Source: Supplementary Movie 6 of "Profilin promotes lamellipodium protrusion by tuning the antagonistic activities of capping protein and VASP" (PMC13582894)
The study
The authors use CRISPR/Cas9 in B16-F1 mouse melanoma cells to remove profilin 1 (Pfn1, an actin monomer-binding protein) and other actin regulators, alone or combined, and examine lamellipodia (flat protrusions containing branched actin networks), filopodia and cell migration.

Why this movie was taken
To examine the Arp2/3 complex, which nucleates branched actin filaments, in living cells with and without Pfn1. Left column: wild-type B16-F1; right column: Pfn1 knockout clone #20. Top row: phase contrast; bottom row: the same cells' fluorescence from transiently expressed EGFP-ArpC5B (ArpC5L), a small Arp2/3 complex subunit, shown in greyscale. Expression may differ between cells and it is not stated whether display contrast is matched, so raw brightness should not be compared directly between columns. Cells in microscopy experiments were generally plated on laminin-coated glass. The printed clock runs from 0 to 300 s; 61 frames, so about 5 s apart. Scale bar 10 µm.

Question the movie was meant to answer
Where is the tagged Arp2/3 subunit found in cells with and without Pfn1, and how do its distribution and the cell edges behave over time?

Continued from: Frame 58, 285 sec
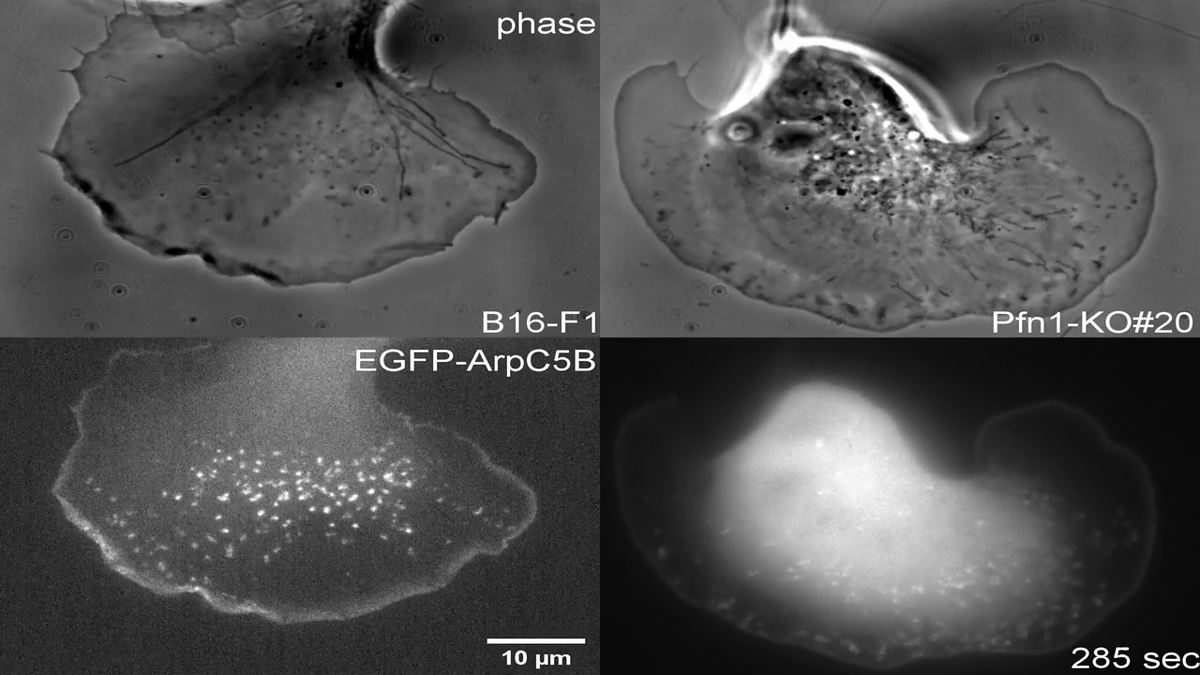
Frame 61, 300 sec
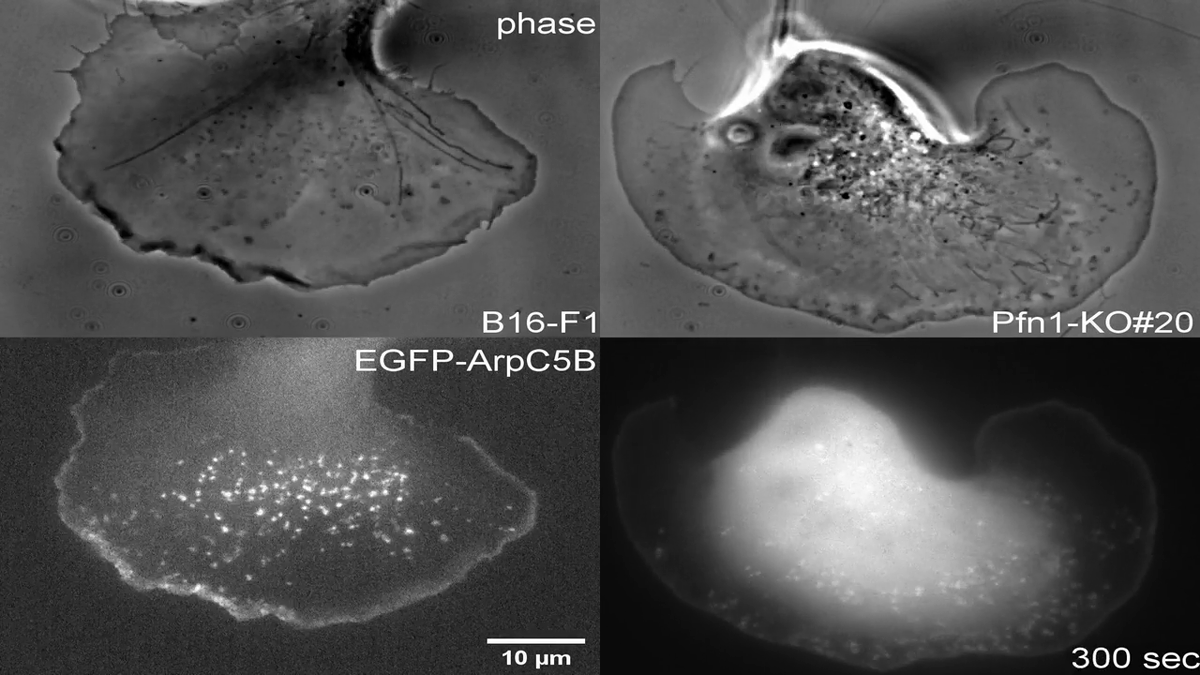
The wild-type cell ends the movie advancing and ruffling at once. Its front gains about 0.5 µm in 15 seconds, close to its usual 2 µm per minute, while the dark folds along the outer flank lengthen into a nearly continuous, scalloped band. The ArpC5B rim there becomes broader and patchier, but stays narrow and even on the smoother side of the front. Branched actin is thus probably still assembling in the folded membrane, although overlapping layers would also strengthen the signal. The pointed outer corner blunts and draws in slightly, and the spiked step near the rear tip becomes less distinct.

The Pfn1 knockout's edge gains no more than about 0.3 µm, with its faint rim retained, while the rear margin of its body creeps forward by about 0.5 µm. In these two cells, Pfn1 loss leaves Arp2/3 at the edge but accompanies slower protrusion, consistent with limited filament elongation; the movie does not measure elongation or Arp2/3 amount.

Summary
Arp2/3 seeds filament branches beneath the membrane, filament growth pushes the edge, and the network behind it is known to flow rearward and disassemble. In the wild-type cell, the EGFP-ArpC5B rim travelled with a front that advanced about 10 µm in 300 s, roughly 2 µm per minute. Protrusion was fairly sheet-like at first, apart from an ArpC5B-rich fold at the front-side corner (strongest 105–115 s, recurring at 140–155 s), where the edge drew back by more than 1.5 µm. Advance became uneven after 165 s. From about 255 s the outer flank ruffled and slowed while the smooth front kept its pace.

The Pfn1 knockout kept a faint rim but gained only about 2–4 µm at its front and lobes, under 1 µm per minute. Two ArpC5B-rich folds travelled sideways along its margin: one from the flank onto a lobe (0–85 s), where the edge briefly turned back, and one from beside the cell body to the top of the other lobe (90–245 s). In each case new sheet pushed out beyond the fold. Once its body rear entered view, at about 160 s, it moved forward faster than the edge. Limited filament elongation probably explains the slow edge, but was not measured.

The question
The movie answers this partly. It shows clearly that the tagged subunit lies along the protruding edge and in internal puncta in both cells, and that the rim persists without Pfn1 (0, 165 and 300 s). The wild-type rim moves with a fast front and becomes brighter and broader where the membrane ruffles (255–300 s). The knockout rim follows a smoother, slower edge and remains on lobes that advance or locally withdraw (60–125 s). The movie cannot show whether Pfn1 loss changes Arp2/3 amount, rim width or turnover, because expression and display may differ and haze from the thick body obscures the signal. In other B16 cells, losing FMNL2/3 formins slows protrusion without changing the pattern of Arp2/3 incorporation (PMC5364437), so a slow edge alone says little about Arp2/3. With one cell per genotype, the speed difference needs replication and rescue.

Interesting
1. The wild-type front outruns its puncta: they shift forward with the cell, but the zone 2–6 µm behind the front is nearly empty of them by 245 s, whereas knockout puncta persist there. Pfn1 loss may weaken rearward actin flow; slow advance alone could also explain it. Confidence is low to moderate. Imaging an endosome marker with actin speckles, in cells matched for edge speed, would test it.

2. Wild-type ruffling is local: the folded, ArpC5B-rich flank gains about 0.5 µm in 40 s while the smooth front gains about 1.4 µm, and earlier bright spots marked edge defects. Branched actin may outpace adhesion there. The association is fairly clear, the cause uncertain. Imaging ArpC5B with paxillin on different laminin densities would test it.

3. The knockout's folds slide along the margin at roughly 5 µm per minute, far faster than its edge advances. Folding may spread sideways between weakly anchored regions, so edge activity and net protrusion can be uncoupled without Pfn1. The movement is clear, its mechanism speculative, and one cell cannot tie it to genotype. Counting such folds in rescued cells, with adhesion markers, would test it.

4. The knockout's rear moves about 2 µm per minute late on, well above its edge speed. Contraction and rear release may therefore remain active without Pfn1. The movement is clear, its mechanism speculative. Myosin inhibition and longer tracking of rescued cells would test it.

